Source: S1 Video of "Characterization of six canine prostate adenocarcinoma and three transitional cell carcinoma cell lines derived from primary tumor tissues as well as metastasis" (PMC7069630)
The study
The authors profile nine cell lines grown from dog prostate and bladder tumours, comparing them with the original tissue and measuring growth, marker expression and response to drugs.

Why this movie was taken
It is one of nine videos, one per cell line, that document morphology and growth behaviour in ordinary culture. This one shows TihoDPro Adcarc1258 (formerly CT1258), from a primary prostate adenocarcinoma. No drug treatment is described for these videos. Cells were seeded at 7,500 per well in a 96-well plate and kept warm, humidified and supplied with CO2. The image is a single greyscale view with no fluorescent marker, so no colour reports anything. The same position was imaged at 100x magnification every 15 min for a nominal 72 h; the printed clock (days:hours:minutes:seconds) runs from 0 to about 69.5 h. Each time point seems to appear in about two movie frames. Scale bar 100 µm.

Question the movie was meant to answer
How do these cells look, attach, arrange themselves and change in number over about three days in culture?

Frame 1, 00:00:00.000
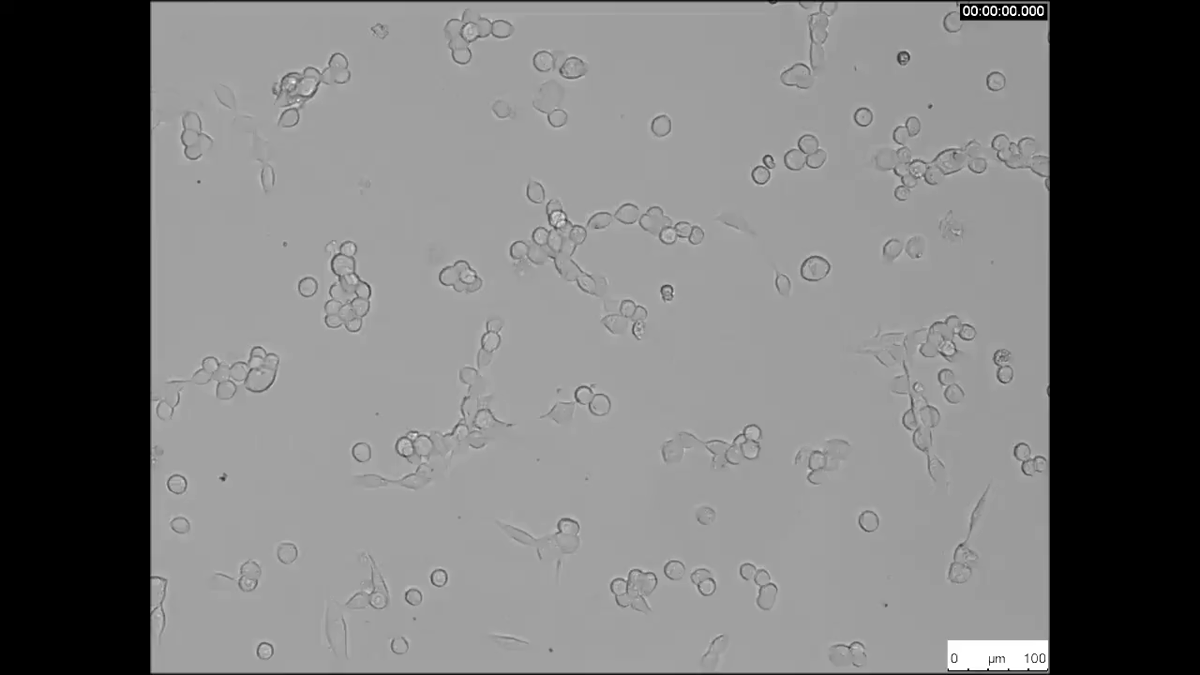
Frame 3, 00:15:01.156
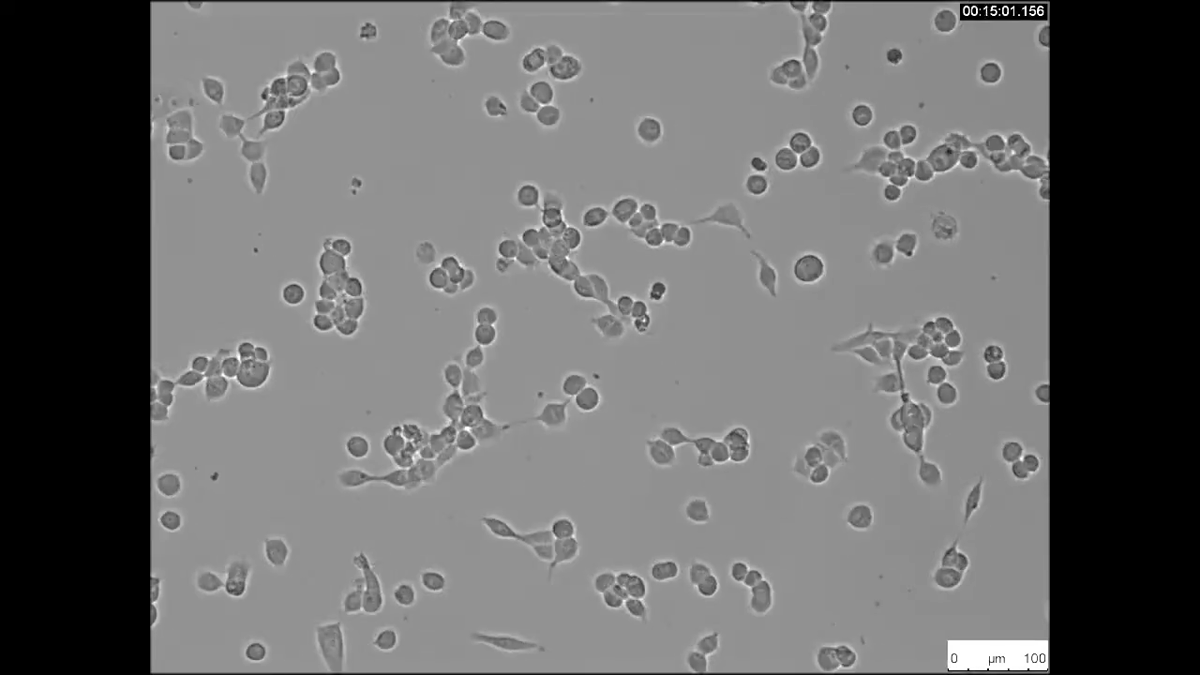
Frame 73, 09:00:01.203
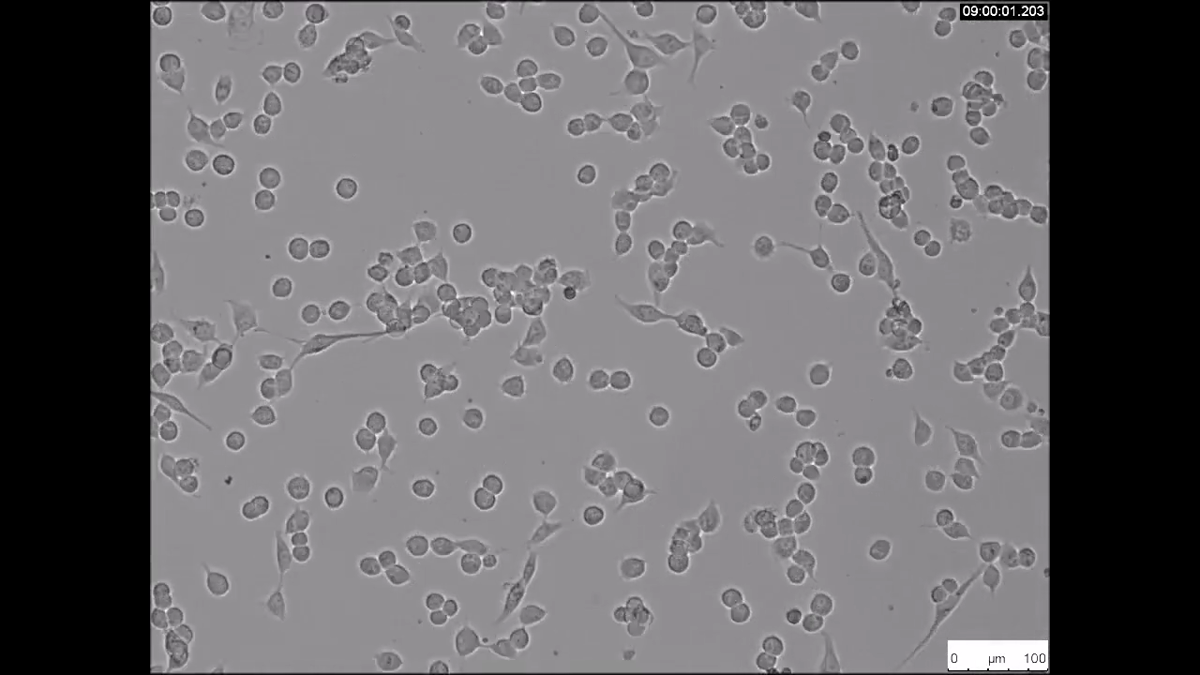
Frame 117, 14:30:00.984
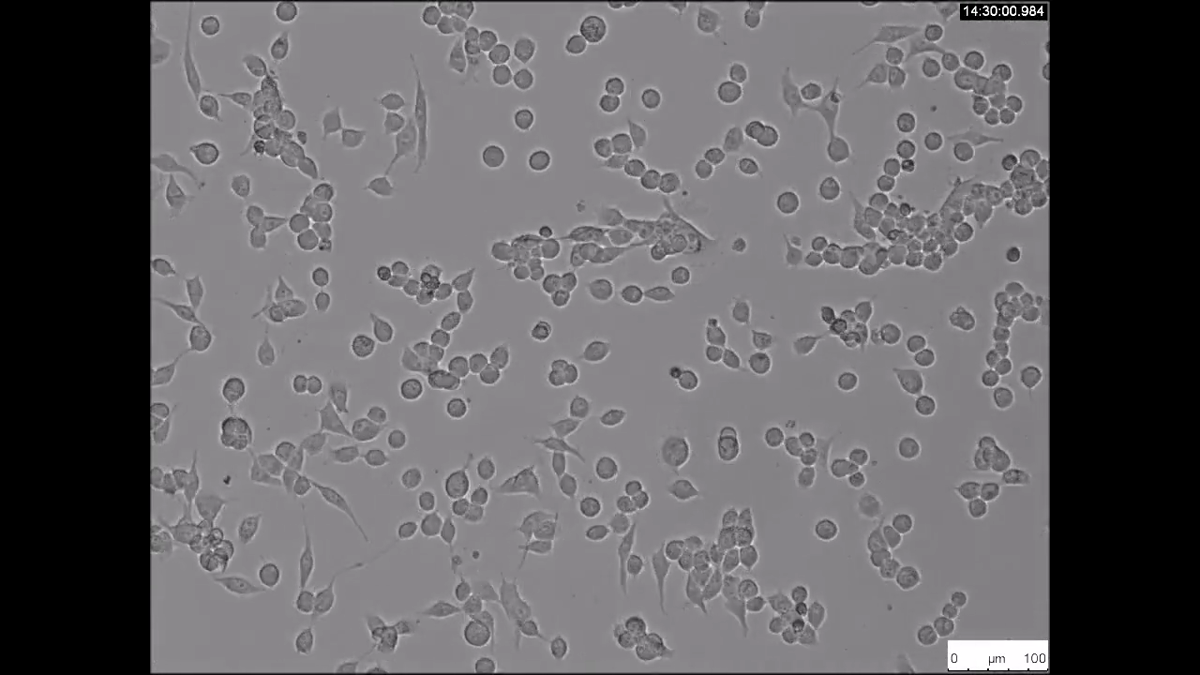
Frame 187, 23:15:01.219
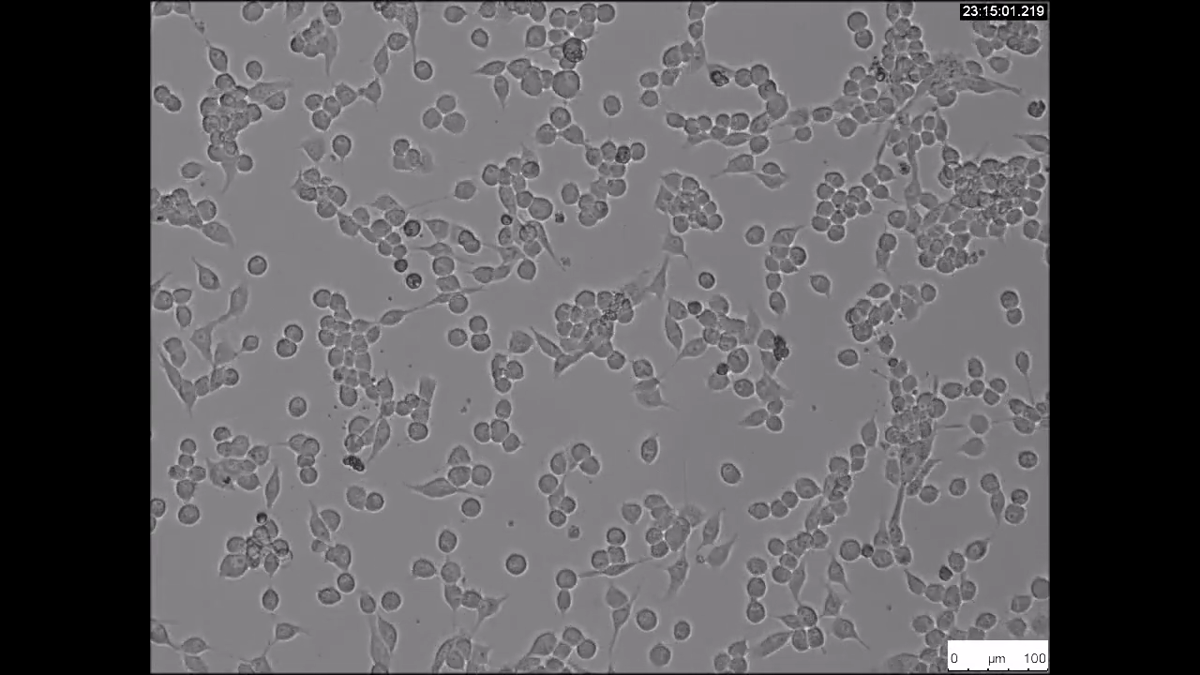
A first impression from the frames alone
An oversized, lobed cell may become a giant migrating cell with a tail about two scale bars long and a round cell on or inside it. Seen: an oversized cell sits in a left-edge chain at 0.25 h. At 1.75 h a very large lobed body with several small rounded outlines over or in it occupies this area. At 3.75 h a broad, fan-shaped cell with a thick, straight process reaching the left edge is there instead, with a ring-outlined round cell superimposed. By 5.75 and 7.75 h the fan end and round outline lie progressively further right. The straight process then spans about 200 µm, and ordinary cells line up along it. Inference: this could be one polyploid or fused giant cell carrying an internalised or riding neighbour, with a tail that fails to retract and acts as a track or tether. The notes mention long spindles and other large cells but not this sequence. Identity between the sampled frames is not secured, and several overlapping cells could mimic it.

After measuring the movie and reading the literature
Giant cell crawls with a long trailing tail
One unusually large dog prostate cancer cell flattens and crawls to the right, drawing out a straight tail that I judge to be over 130 µm long, while ordinary round cells sit on it in turn and are left behind, with no sign that any was swallowed for good.

What cannot be tested comes first: there is no nuclear or membrane dye, so ploidy, fusion and engulfment remain open, and the main event is one cell.

The first reader suspected that an oversized cell became a giant migrating cell with a long tail and a round cell on or inside it. Followed at every 15 min time point, the large cell and tail are real; the single carried cell is not.

At 0.25 h a body of 28-30 µm sits in a chain of cells whose field median is 17 µm. Ordinary cells cling to it. It makes a spike, rounds up at 1.5-2 h, then flattens into a fan and draws out a rear process from about 2.75 h. This secures the step the reader could not: the lobed body spreads instead of dispersing. Debris on the dish moves no more than 5 µm from 1.25 to 7.25 h, so this is migration, about 34 µm/h at the front by eye.

The tail is not a permanent tether. Its tip moves from x=158 to 177 between 5.25 and 5.5 h, and to 203 by 6.75 h, then stalls to 8 h. Tip to front is about 205-210 µm at 7 h. Later a spindle cell lies on it and the two become inseparable.

Two of two round-cell groups ended behind or outside the body. Surface riding fits best; brief engulfment is not excluded.

Against my reading: from 5 to 6.5 h several cells, including a second large one, overlap the body, and the fan is lost after 8.25 h, so identity to 7.75 h is likely (75%), not proven. The published DAPI field of this line shows no giant nucleus.

Two further large cells in this field were followed. Both spread and trailed a process, of about 50-70 µm, one with round cells on it; a third large rounded cell apparently divided. So 3 of 3 spread large cells trail a process, but only one has the very long tail. Ordinary spindle cells also reach about 100 µm, and TCC1509, 1 of 4 other movies opened, shows long processes with overlying round cells on ordinary-sized cells. The paper describes low anchorage and prominent protrusions for exactly these two lines. Large size is therefore not needed for this behaviour.

Giant multinucleated CT1258 cells are known after drug treatment, and cancer cells travelling on long processes are known with fibroblasts. What is added is one untreated example combining these: modest interest.

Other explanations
(1) Clump of ordinary cells that disperses. Against: one smooth large outline turns into one broad fan in consecutive frames. About 5%.
(2) Internalised cell (entosis, cannibalism). For: crisp ring with bright interior at 5.5-6.0 h. Against: both groups end behind or outside the body; overlapping cells look similar in S8. Brief engulfment and release not excluded. 10-15%.
(3) Tail is two end-to-end cells or is taken over. Before 8 h one line with a slight bend at x=280-290. Later a spindle cell lies on it. 15% early, 60% late.
(4) Identity switch to the second large cell at 5.0-6.5 h. About 25%.
(5) Scratch or fibre. Against: it grows from the fan and its tip moves about 45 µm. Below 3%.
(6) Permanent tether. Against: tip retracts 5.25-6.75 h; for: it then stays put to 8 h.
(7) Large because it is about to divide. A large rounded cell nearby does become two, but the target stays spread and migrating with no division seen to 8.25 h. About 10% for a large G2 cell.

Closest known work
Nearest opened: PMC6888667 (by keyword): same line CT1258, similar 15 min live imaging; enlarged multinucleated polyploid cells after the drug FX-9 by failed cytokinesis. Same: giant cells of this line. Differs: drug-induced; no tail or riders in the passages read; its control movies were not seen.
PMC7069630 (source, by keyword): same movie; protrusions, low anchorage, aggregation.
PMC6342997 (opened by keyword): cancer cells adhere to and migrate along long fibroblast protrusions in collagen. Differs: heterotypic, 3D.
Abstract only: PMC12374962 (migration of drug-induced giant cells with daughters), PMC10881163 (abrupt irregular retraction of narrow trailing edges in fibroblasts), PMC5624876 (entosis stages in adherent tumour cells).
Left as new: one untreated example of a giant cell of this line with a tail of this length and stepwise retraction, with ordinary cells on it.

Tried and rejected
Distance-transform sizing missed the known giant cell, replaced by radial circle fitting, which finds it. First debris template matched poorly, replaced. Ridge/Hough tail detector missed the known tail in 3 of 4 test frames; weak indication only. Checks returned no output and 27 and 28 had syntax errors; nothing used. Rejected readings: dispersing clump, fibre or scratch, stage drift, a single round cell carried throughout.

